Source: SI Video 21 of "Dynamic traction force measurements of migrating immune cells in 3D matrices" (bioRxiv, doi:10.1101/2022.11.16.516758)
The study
The authors develop a method to calculate the forces that cells exert on a 3D fibre matrix from how the matrix deforms over time, and apply it to natural killer cells and other cell types.

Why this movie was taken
To view cell shape and the surrounding matrix at higher time resolution than the confocal stacks used for force measurement. It shows the human natural killer cell line NK92 in a 1.2 mg/ml collagen type I gel, with no drug treatment mentioned. Single panel, differential interference contrast (DIC), 63x oil objective, greyscale, no fluorescent marker. Images are 2 s apart; the clock at top left appears to be h:mm:ss. The focus was adjusted by hand during recording, so changes in sharpness may not be biological. After the main sequence, some consecutive images are replayed forward and backward, so time can run in reverse near the end. A white bar at the bottom edge is probably a progress bar. Scale bar 20 µm.

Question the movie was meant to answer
How do the cell's shape and position, and the collagen around it, behave over time?

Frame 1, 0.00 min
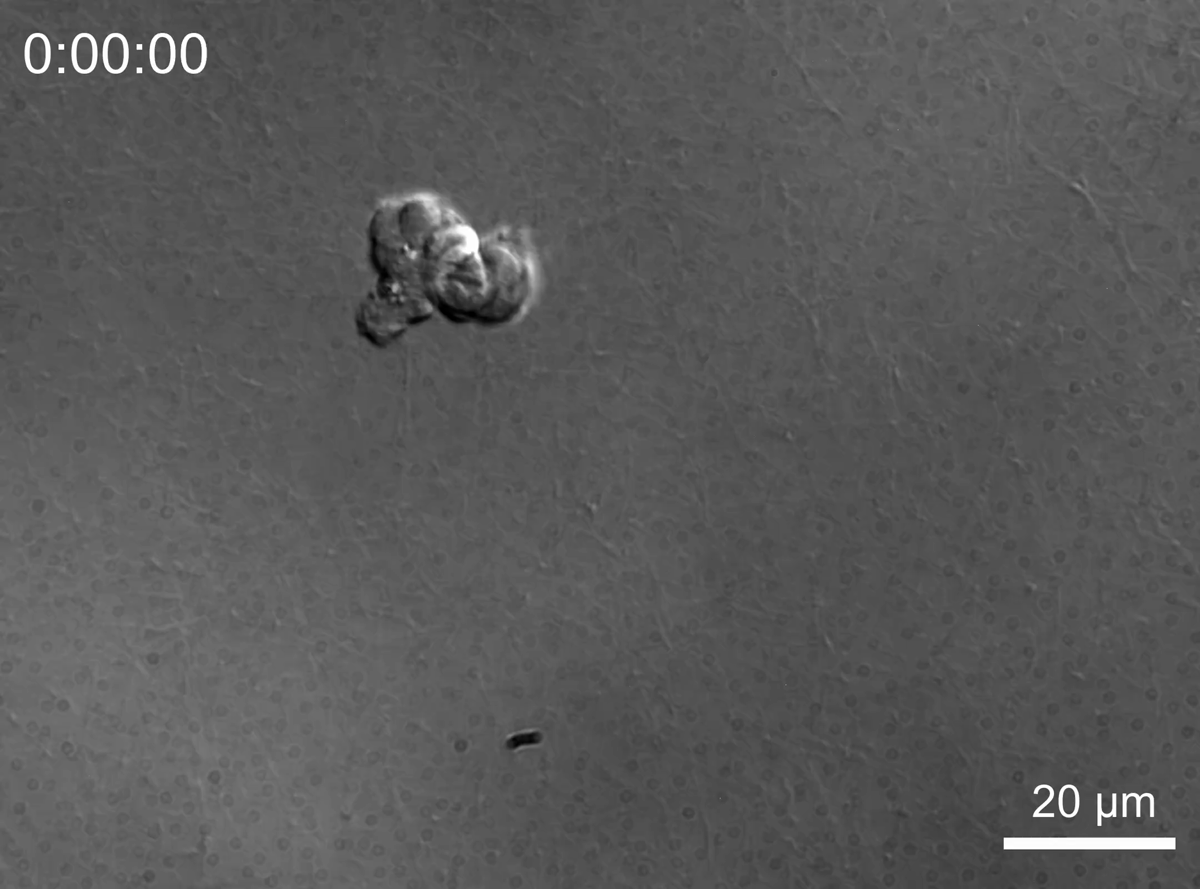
An NK92 cell, a human natural killer line, sits in a loose mesh of collagen I fibrils that it must squeeze through and may also pull on. In other work, lymphocytes in 3D gels move in an amoeboid way: actin polymerisation and pressure-driven blebs extend the front, myosin II contracts the cortex and rear, and the nucleus, the stiffest large part, is often what limits passage through narrow pores. Such cells can advance with weak adhesion by wedging against fibres, but the study behind this movie asks whether they also generate real traction. Fibres drawn toward the cell would point to pulling, and fibres pushed aside to simple squeezing. Images every 2 s should catch brief contractions that slower confocal stacks could miss.

At the start the cell is already strongly polarised or constricted rather than round. It spans about 20 µm, with rounded lobes joined at indentations, a folded region between two of them, and a smaller protrusion at one end beside a cluster of granules, possibly lytic granules or other vesicles. The lobes may be blebs or cell body squeezed between fibres, and a second, touching cell cannot be excluded. The small protrusion could be a uropod, but a single frame does not give direction. The surrounding fibrils show no clear convergence on the cell, so any strain on the matrix is not yet evident.

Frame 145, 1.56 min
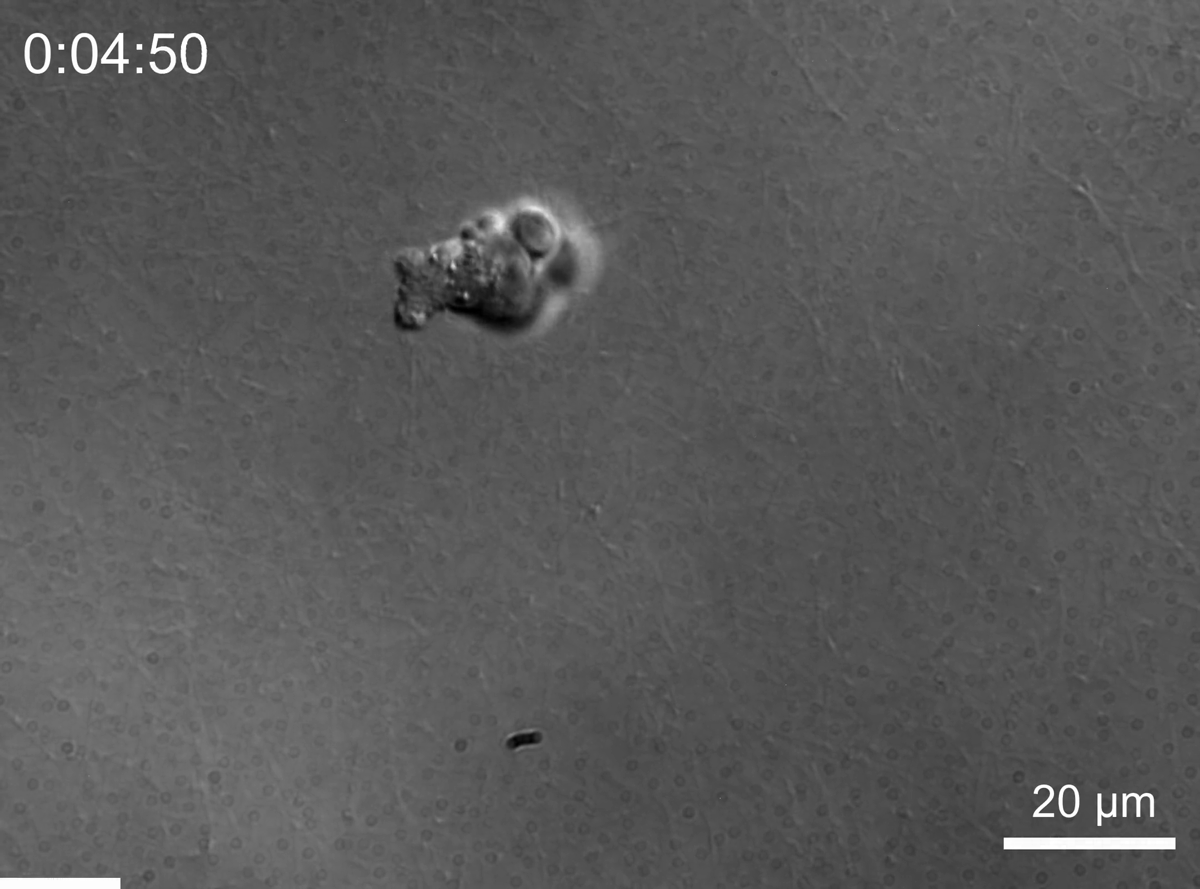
The NK92 cell is moving its body through a constriction, from the granular lobe into the lobe opposite, which is now clearly its front. Over nearly 5 min on the clock, the front advances about 7 µm and swells, while the rear shrinks to a short, ragged tail that moves only about 4 µm. The waist stays narrow until about 4:00. By 4:50 the granules, previously in the rear lobe, lie in mid-body, so that final transfer is fast.

This timing suggests a bulky part, perhaps the folded nucleus, cleared the narrow gap first and the softer cytoplasm followed. Myosin II contraction at the rear probably drives the flow, and the rounded bulges at the front may be pressure-driven blebs. The front blurs while nearby fibrils stay sharp, so it is probably growing out of the focal plane.

The shared flow makes a second cell less likely, and supports reading the small protrusion as a uropod. Nearby collagen shows no obvious displacement, so squeezing is clearer than pulling here, though small or out-of-plane strains could be missed.

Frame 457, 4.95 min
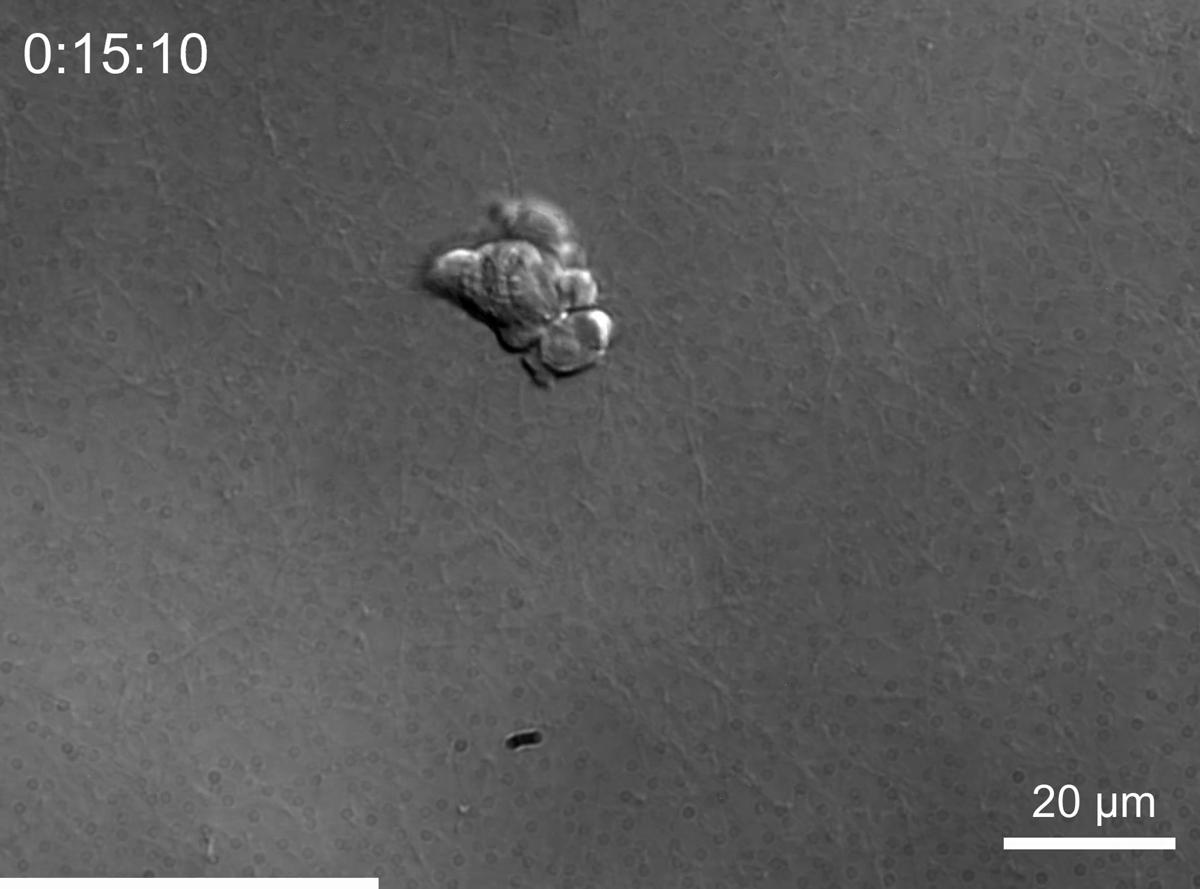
The NK92 cell stalls, then starts a new front and begins to pull on the gel. From 4:50 to 8:20 it finishes drawing itself together, with a body about 10 µm across, although refocusing near 6:30 contributes to the change in look. It holds that shape with only a few small flank bulges, present from about 11:20 and gone by 13:00. New rounded buds stand out away from the old front by 13:30, and by 15:10 one is a lobe about 8 µm wide, while the old front has shrunk.

Such short-lived, round buds fit pressure-driven blebs that re-form an actin cortex and retract. The cell is probably testing gaps until one yields. The pinched neck, with bright granules beside it, suggests a pore or a fibre across the cell, and the wrinkled body may be emptying.

The tail has moved only about 4 µm net. The collagen is still within 0.03 µm on average from 7:00 to 14:00, but then moves toward the cell from all sides: by 15:10 the average within 15 µm is about 0.2 µm, and near the new lobe about 0.4 µm. So the cell is gripping the matrix as the new front grows, probably through myosin II contraction.

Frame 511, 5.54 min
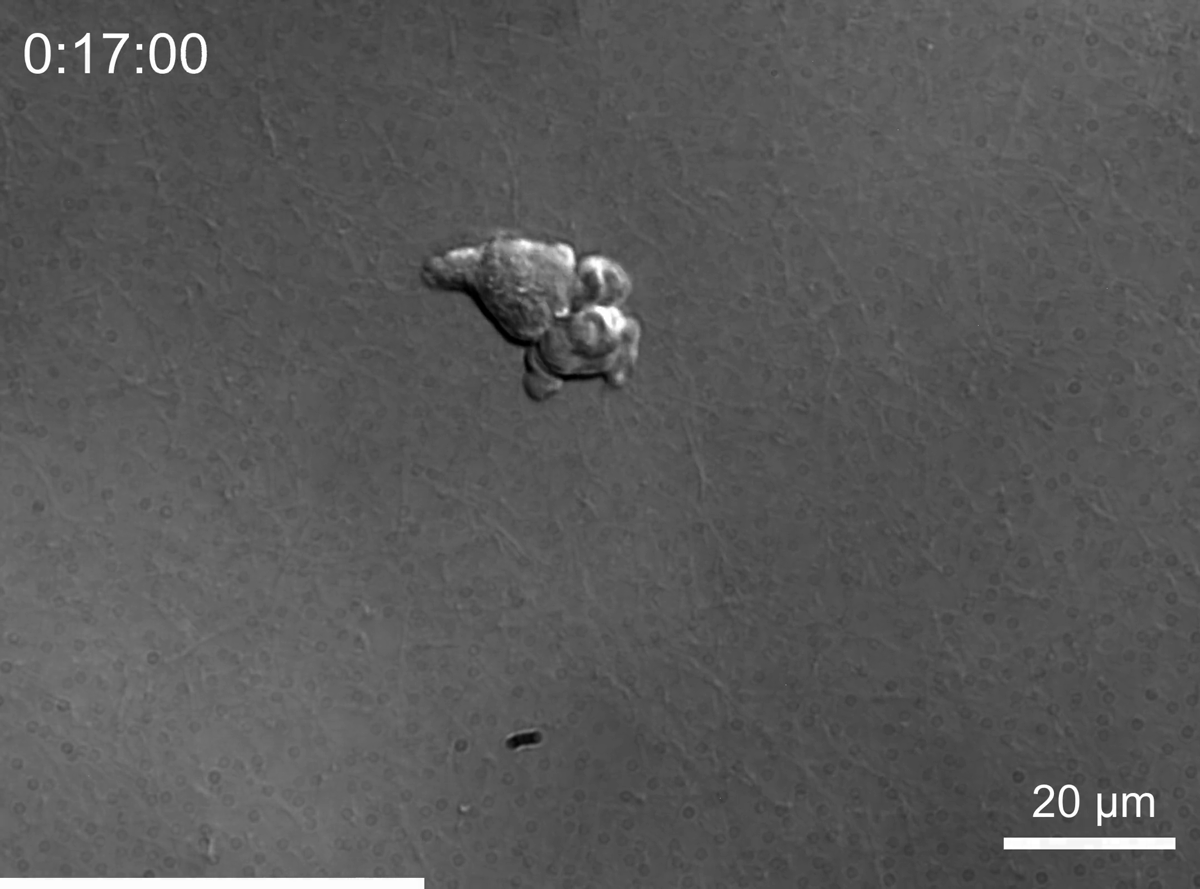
The NK92 cell has committed to its new front, is withdrawing the old one and pulls harder on the gel. The blurred old lobe shrinks between 15:10 and about 16:10, and its cytoplasm probably returns to the main body, which loses its grooves and stays large. That weakens my earlier suggestion that the body was emptying.

Beyond the neck, small projections appear at the leading edge by about 15:50. A neighbouring bud then swells into a lobe about 6 µm wide by 17:00, still separated from the first by a cleft. The cell is probably pushing through adjacent gaps around a fibre, with its nucleus perhaps still behind the neck.

The leading side gains 3–4 µm while the tail tip barely moves, so the cell stretches. Collagen ahead of and beside the front is drawn back toward the cell by a further 0.2–0.3 µm, reaching about 0.4 µm. Behind the tail, fibrils were pulled forward by about 0.27 µm up to 15:20 and then roughly hold. Pulling inward at both ends means the cell is attached or hooked to fibres front and rear. Fine threads at the tail, clearest from 15:30 to 16:20, could be retraction fibres or loaded collagen.

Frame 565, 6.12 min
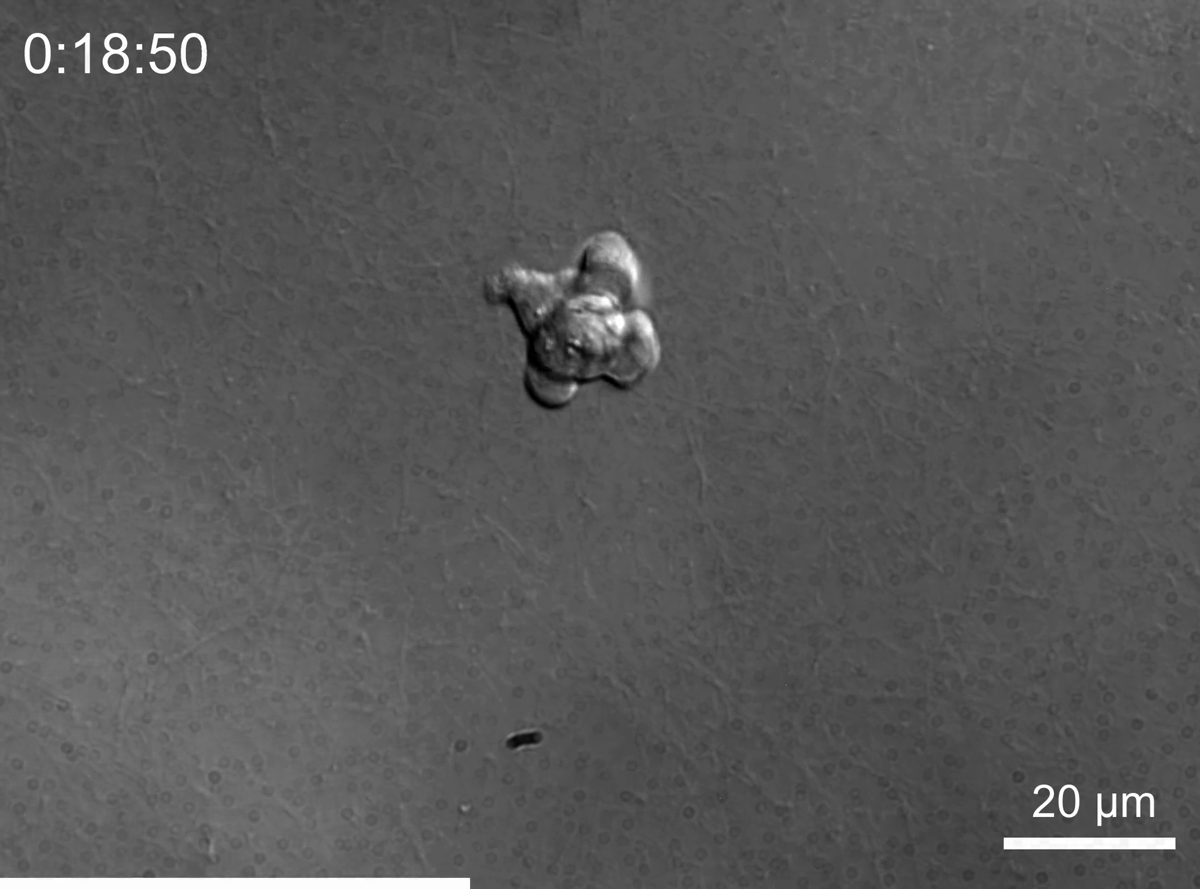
The NK92 cell is now hauling its rear through the gap, and the stretch it built up earlier is released. Between 17:00 and 18:50 the large rear body empties to a small wedge. Its bright granules reach the neck and then appear in the swollen central body beyond it, so cytoplasm and organelles are really being transferred. If the nucleus was still behind the neck, it has probably crossed too, but it cannot be identified here.

The tail tip advances about 7 µm, slowly at first (about 2 µm/min until 17:50), then at over 5 µm/min. Fibrils behind the tail, held 0.14 µm forward at 18:00, spring back along the tail axis to within 0.02 µm by 18:20, just as the tip speeds up. That recoil favours an attachment letting go over a bulky part simply clearing the gap. Fine threads still trail from the tail around 17:50–18:10.

The front gains only about 2 µm as its small projections are absorbed into a smooth lobe, while the upper bud swells outward by about 3 µm. Incoming volume thus inflates several rounded lobes, as pressure would. Collagen ahead stays drawn in by about 0.5 µm, so the front keeps its load while the rear gives up its own.

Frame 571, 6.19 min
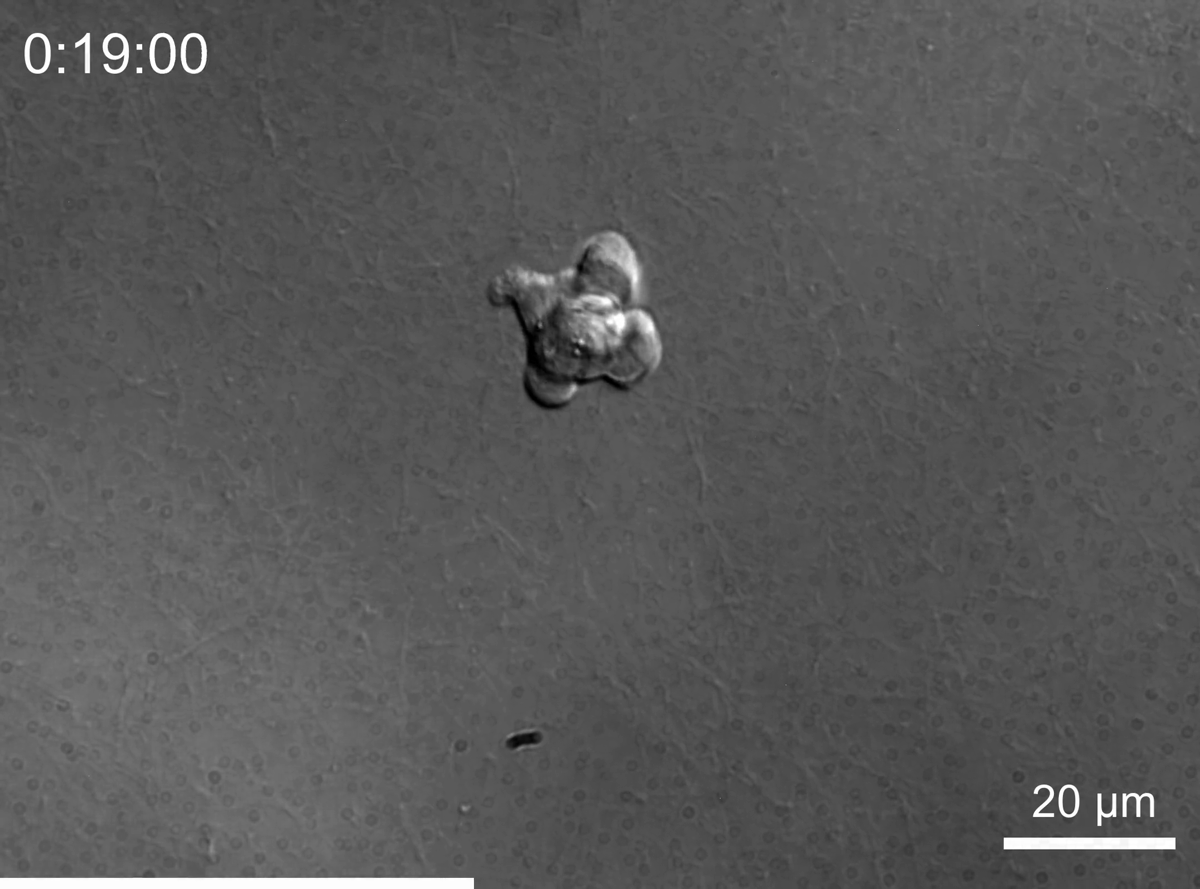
The NK92 cell changes little in these 10 s, but its rear is still retracting. The blunt tail tip moves in by roughly 0.5 µm, about 3 µm/min, so the fast haul may be easing, although so short a step gives only a rough rate. The rounded lobes keep their outlines to within a few tenths of a micrometre, and the clefts between them persist.

Myosin II is probably still shortening the tail, whose remaining volume is now too small to inflate the lobes visibly. Stable lobes would also fit blebs whose membrane has regained an actin cortex, or lobes held in place by the surrounding fibres; DIC cannot separate these. The bright granules stay in the central body, so no further organelle transfer is evident.

The collagen shifts by about 0.01 µm or less on average in this step, so the last tail retraction adds no pull. It does not spring back either: fibrils ahead of the cell stay about half a micrometre closer than at 13:00, so the front is still holding the gel under load.

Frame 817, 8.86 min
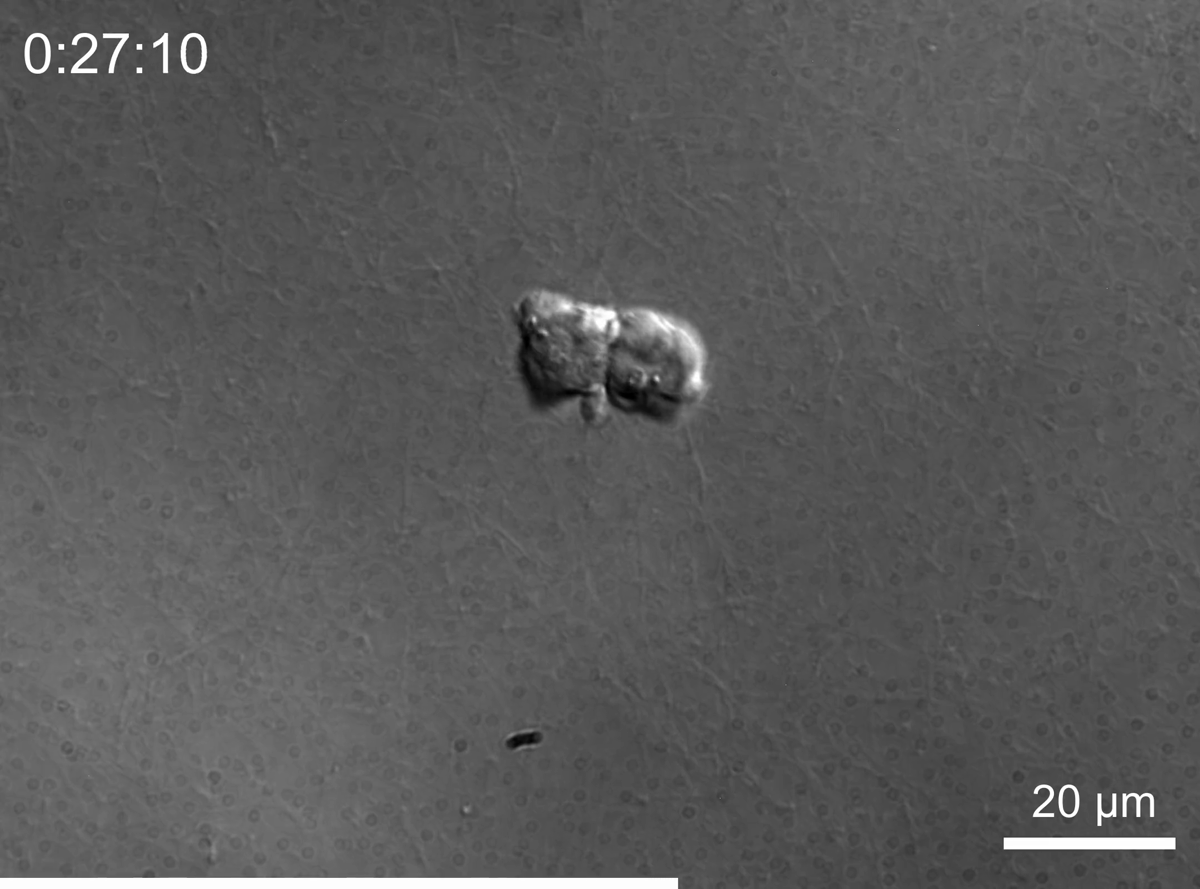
The NK92 cell lets the gel relax, pauses, then starts a second pull as it puts its volume into one protrusion. The bud beside the tail is no longer seen in profile by 20:20, so the earlier stable lobes were brief. The tail shortens about 2.5 µm by 21:40, then stalls as a blunt stub. The lobe opposite the tail advances about 2 µm by 21:40, pauses until 25:50, then surges nearly 3 µm by 27:10. By then the third, defocused lobe has largely gone, so its contents probably helped fill the leader.

The cell is now an hourglass about 22–24 µm long, with granules in both halves. The cleft stays within 1–2 µm of one place while the front moves, as expected if a fibre or pore pins it. A small bud at the cleft by 27:10 may be a bleb squeezed out there.

Between about 20:00 and 22:00 collagen on both flanks springs back 0.2–0.4 µm, then stays almost still until 25:40. It is then drawn in again, by about 0.2–0.3 µm on each flank of the cleft and 0.4 µm for the strand near the leader. The pause is therefore a slack phase, and the surge begins with renewed contraction, probably by myosin II.

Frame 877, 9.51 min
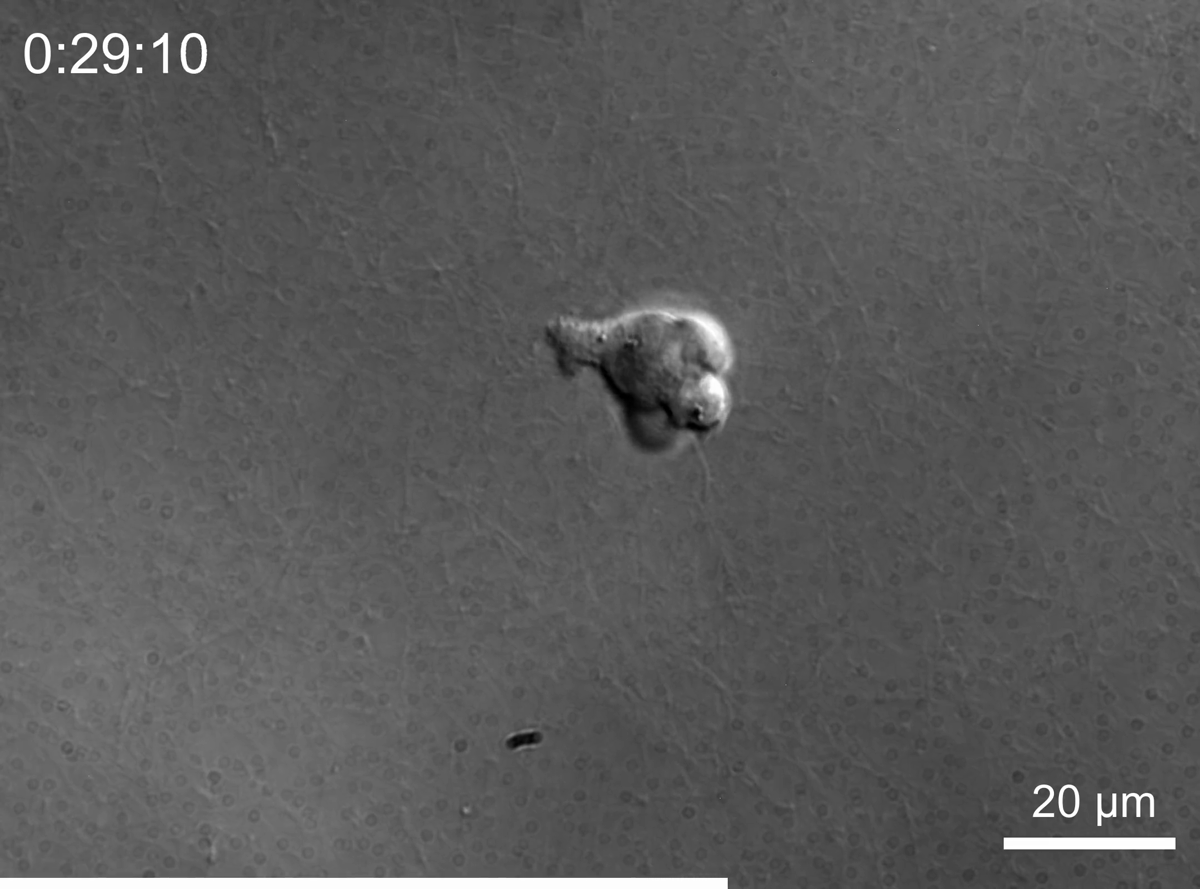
The NK92 cell is pushing its rear half through the cleft and spreading that volume over several new fronts while it pulls on the gel ahead. The rear lobe narrows from 27:10 onward while its tip stays put; the tip then jumps about 3 µm from 28:10 to 28:50 and stalls again. So cytoplasm empties forward before the tail lets go, as expected if myosin II squeezes an anchored or wedged rear. Rear granules reach the cleft by about 28:10 and lie past its former position by 28:50, by which time the cleft has smoothed out. A bulky part, perhaps the nucleus, has probably cleared it.

The small bud at the cleft is gone by 27:50. Meanwhile, a bud at the leading corner inflates within about a minute to a 5 µm lobe, with granules carried into it, and a defocused lobe grows beside it. The single leader has therefore split again, perhaps around another fibre. The front gains 3–4 µm.

Collagen on the flanks of the cleft reaches its closest approach near 28:00, then one flank eases. Ahead of the front the pull grows from almost nothing to about 0.5 µm by 29:00, so the load moves forward with the cell body. Fibrils behind the tail shift by only about 0.1 µm, with no recoil at the jump.

